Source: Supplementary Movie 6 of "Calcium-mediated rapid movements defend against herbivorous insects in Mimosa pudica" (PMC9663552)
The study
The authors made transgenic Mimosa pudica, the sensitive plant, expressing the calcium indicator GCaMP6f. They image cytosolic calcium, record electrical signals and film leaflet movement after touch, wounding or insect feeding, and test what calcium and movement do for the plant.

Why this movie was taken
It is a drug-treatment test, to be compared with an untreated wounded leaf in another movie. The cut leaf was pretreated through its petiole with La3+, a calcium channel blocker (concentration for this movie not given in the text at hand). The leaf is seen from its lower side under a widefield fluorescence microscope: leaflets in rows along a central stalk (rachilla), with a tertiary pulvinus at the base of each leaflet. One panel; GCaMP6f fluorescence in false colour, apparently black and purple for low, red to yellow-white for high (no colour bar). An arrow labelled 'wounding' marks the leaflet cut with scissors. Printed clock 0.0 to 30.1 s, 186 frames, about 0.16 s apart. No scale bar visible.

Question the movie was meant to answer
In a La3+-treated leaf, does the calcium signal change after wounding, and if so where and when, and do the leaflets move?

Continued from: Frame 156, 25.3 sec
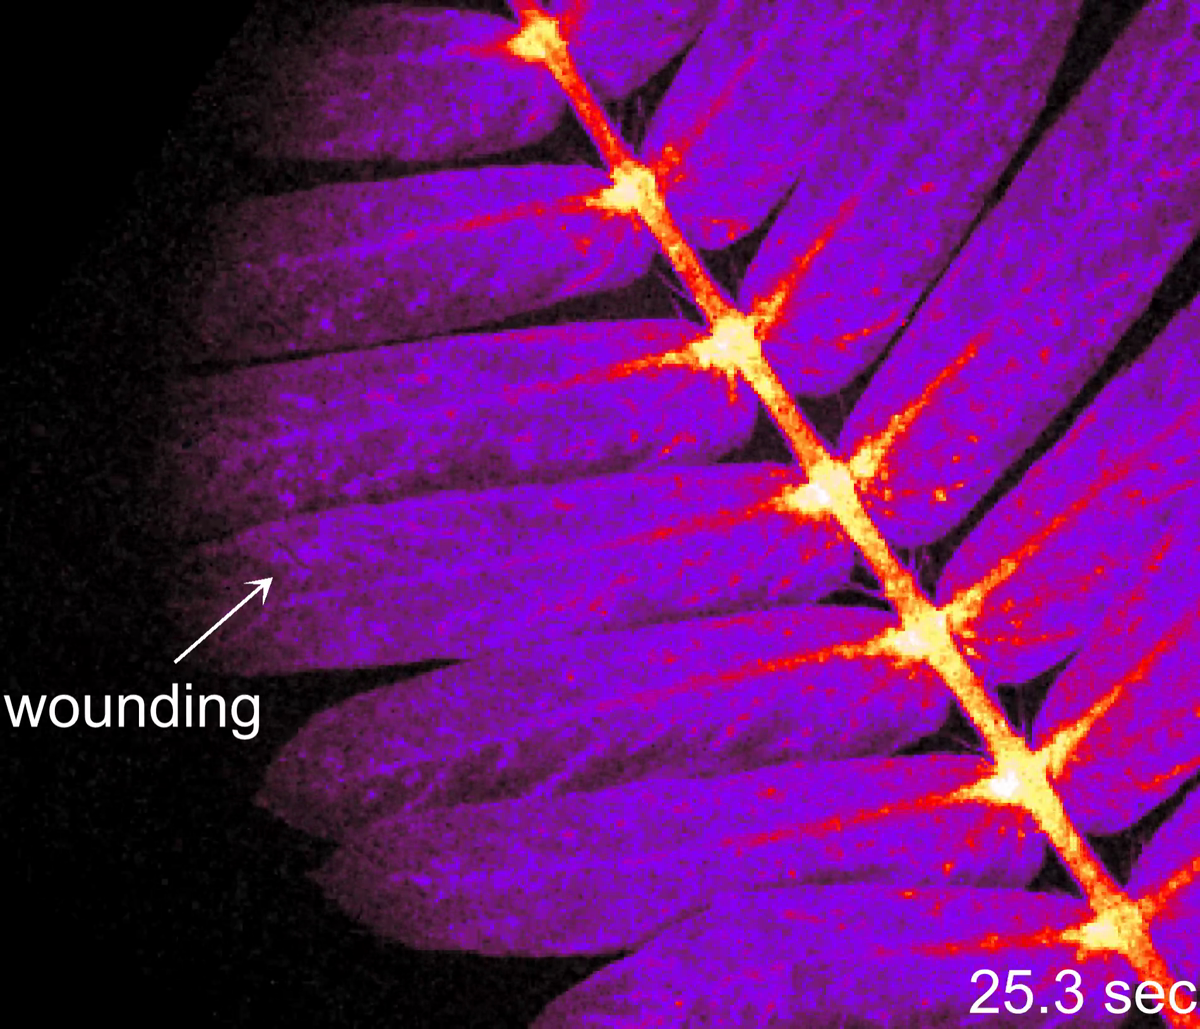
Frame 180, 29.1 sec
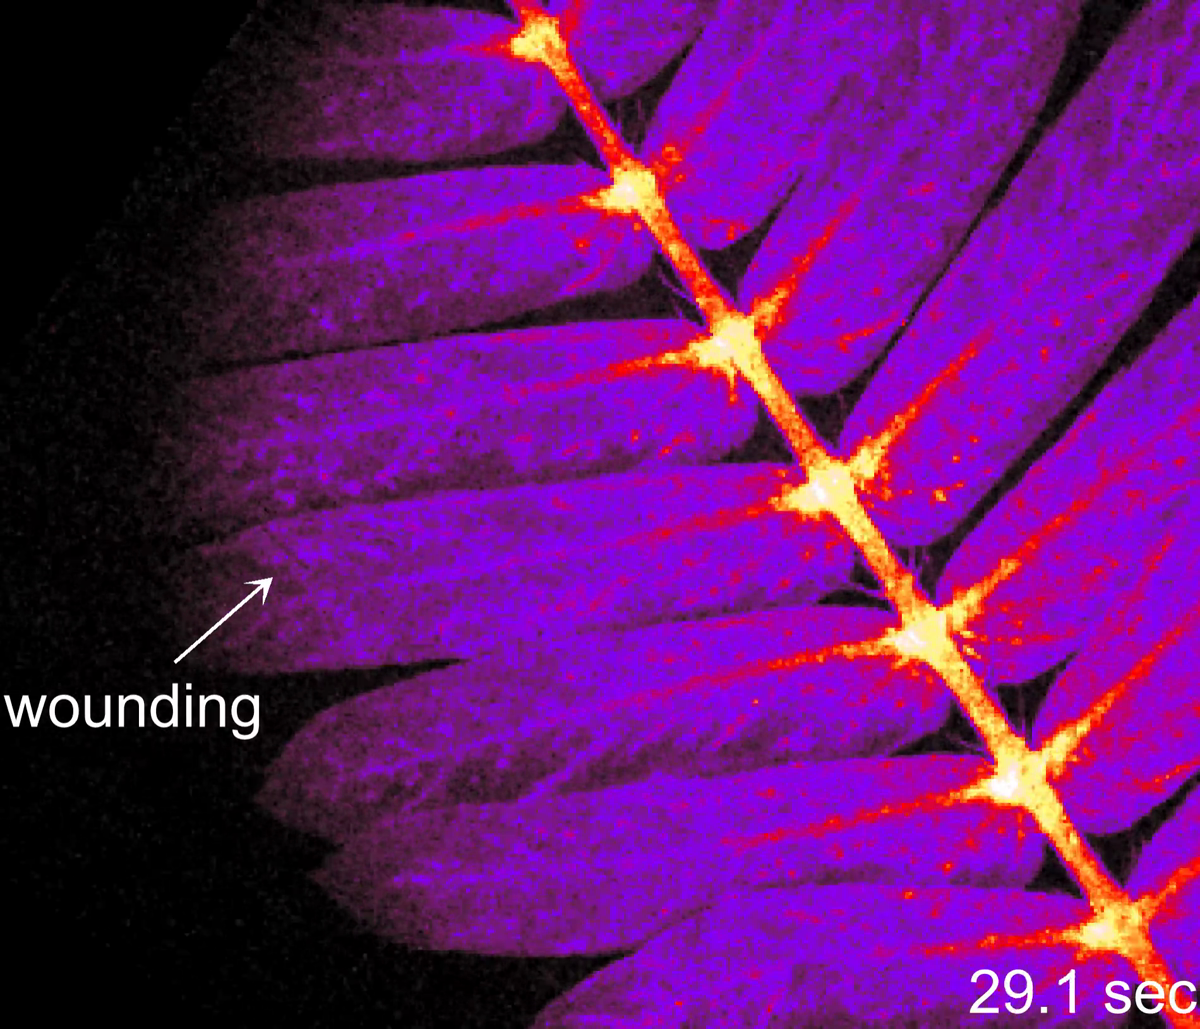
The leaf remains open about 24 s after the scissors left, while its local wound signal subsides without having reached the midvein or pulvinus. The slit's edges have lost most of their extra brightness, the marginal tissue nearest the slit is fading, and the far end of the strip is still raised. Such a wave of rise and decline moving away from the cut favours a calcium signal in living cells over sap simply spreading, though it does not prove it. The slit stays visible as a thin dark line.

The target midvein, pulvini and rachilla stay within flicker, and the gap beside the wounded leaflet keeps its shape, so its motor cells have not begun even a slow loss of turgor.

Long-range calcium and movement are missing together, which fits calcium entry acting upstream of motor-cell ion release, but absence alone cannot prove that order. La3+ treatment of tertiary pulvini is known to make them gradually lose their ability to fold (PMC7284940), so the motor organs themselves may also be blocked. Feeding through a cut petiole is itself a wound that could lower excitability. A leaf fed the same solution without La3+, then cut equally hard, would separate these explanations.

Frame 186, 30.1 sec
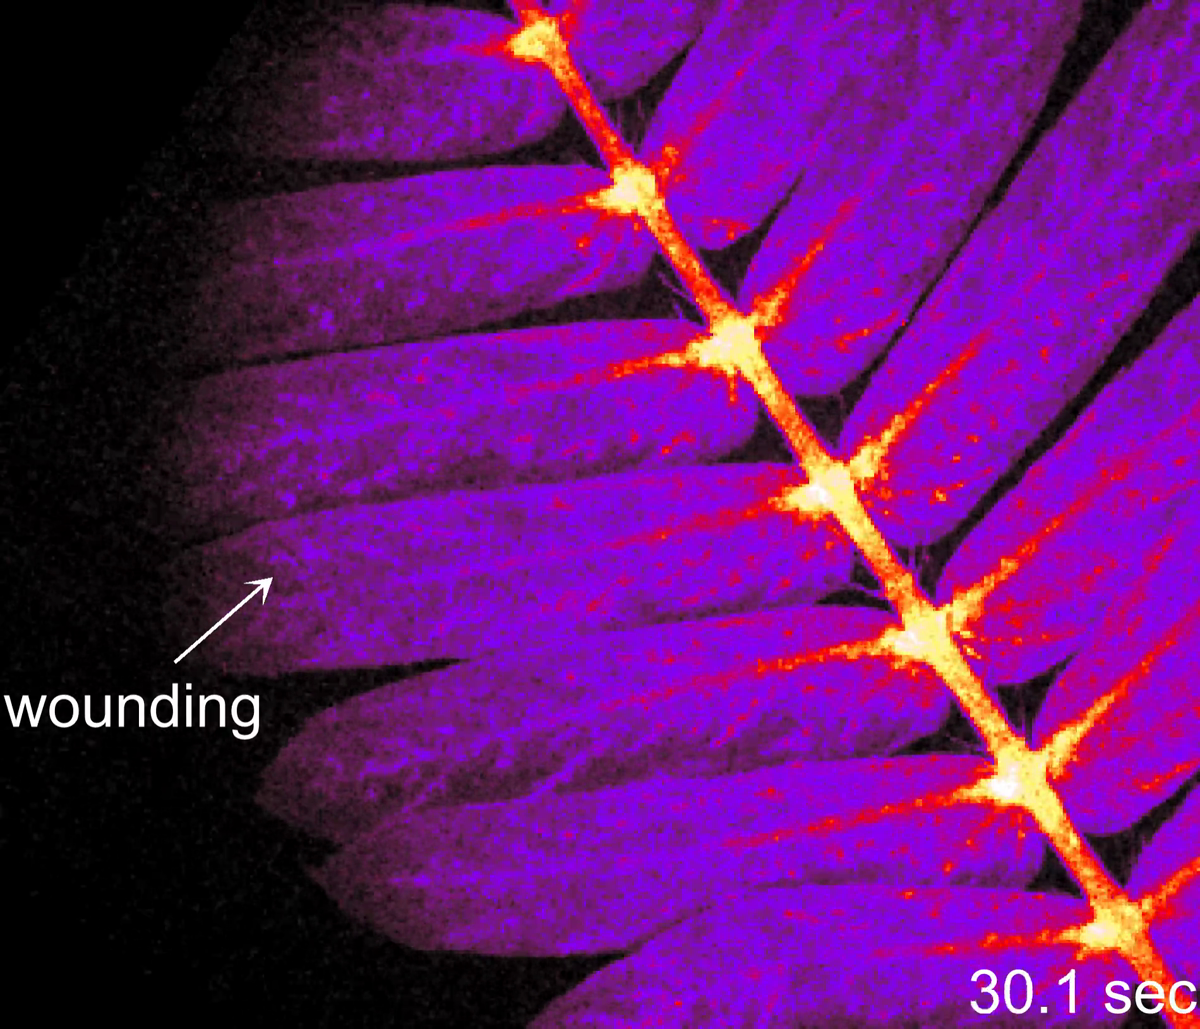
The leaf finishes the recording unfolded, about 25 s after the scissors left: a weak wound signal remains in part of the cut leaflet's margin, and nothing detectable has reached the midvein or any pulvinus. The target midvein, rachilla and pulvini vary only within flicker, and the gap beside the wounded leaflet keeps its shape, so the motor cells still hold their turgor. The only leaf movements seen were passive, while the scissors were in contact.

The pulvini are bright, but only a small part of each sits at the top of the display range, so there is room to see a flare like the one that whitens untreated pulvini (Movie 5). A much smaller rise could still be missed.

The simplest reading is that La3+ leaves a slow, short-range calcium response next to the wound but blocks its entry into, or spread along, the midvein, leaving the motor cells untriggered. The untreated leaf supports this, since it folded within about 17 s of a cut. The remaining doubt is whether this nick, which seems to stop short of the midvein, was an equal stimulus.

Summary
In Mimosa, wounding sends calcium and electrical signals through veins to the pulvini, where motor cells lose ions, water and turgor, folding the leaflets. This La3+-treated leaf made only a weak, slow, local response and did not fold. At 0.0 s its leaflets were open, with GCaMP6f signal strongest in pulvini, rachilla and midveins. From about 2.9 to 4.9 s the scissors bent the target leaflet and pulled the rachilla, which then partly recoiled. By 4.9 s a slit with bright edges lay in the target tip, and its edges brightened until about 10 s. From about 9 s a faint GCaMP6f rise crept from the slit along the cut margin toward the leaflet base. It stalled near 20 s, a little over a third of the way to the pulvinus, and faded first near the slit. The midvein, rachilla and pulvini showed no such rise, and all leaflets kept their angles until 30.1 s. La3+ most likely blocked the calcium entry that carries the signal along the midvein and triggers motor cells.

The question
Yes, the calcium signal changes, but weakly and locally: at the slit from about 5 s, then along the near margin from about 9 to 20 s. It never appears in the midvein, rachilla or pulvini, and no leaflet folds. In the study's untreated leaf (Movie 5), the wound signal entered the midvein about 8 s after the cut, reached the pulvinus after about 17 s, and folding followed at once. A midvein or pulvinus response of that size would have been visible here. A small brightening of all tissues together, between about 5.5 and 7.5 s, is probably illumination. One leaf of each kind, with cuts that may differ, cannot alone prove that La3+ is the cause, but the study's other La3+-treated leaf (Movie 4) also showed no flare at its pulvini and no folding.

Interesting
First, the marginal signal persists under La3+ and advances at less than half the relative speed of the untreated midvein signal. Slow local spread may be less La3+-sensitive than vascular conduction, or La3+ fed through the petiole may reach the margin poorly. Confidence is moderate that the rise is real, lower that it is calcium rather than sap. Image it at higher magnification with a calcium-insensitive reference, and measure lanthanum along the leaflet.

Second, pushing and pulling also evoked no response, although touch folds untreated leaflets (Movie 1). La3+ may block a step shared by touch and wounding, or excitability may be low. I am sure of the absence of folding, not its cause. Apply measured touches and cuts while recording voltage and calcium, with petiole-fed controls lacking La3+.

Third, the slit seems to end short of the midvein. If injury must reach the vein to start a fast signal, the stimulus may have been weak. Confidence is low. Compare cuts that spare and cross the midvein, with and without La3+.

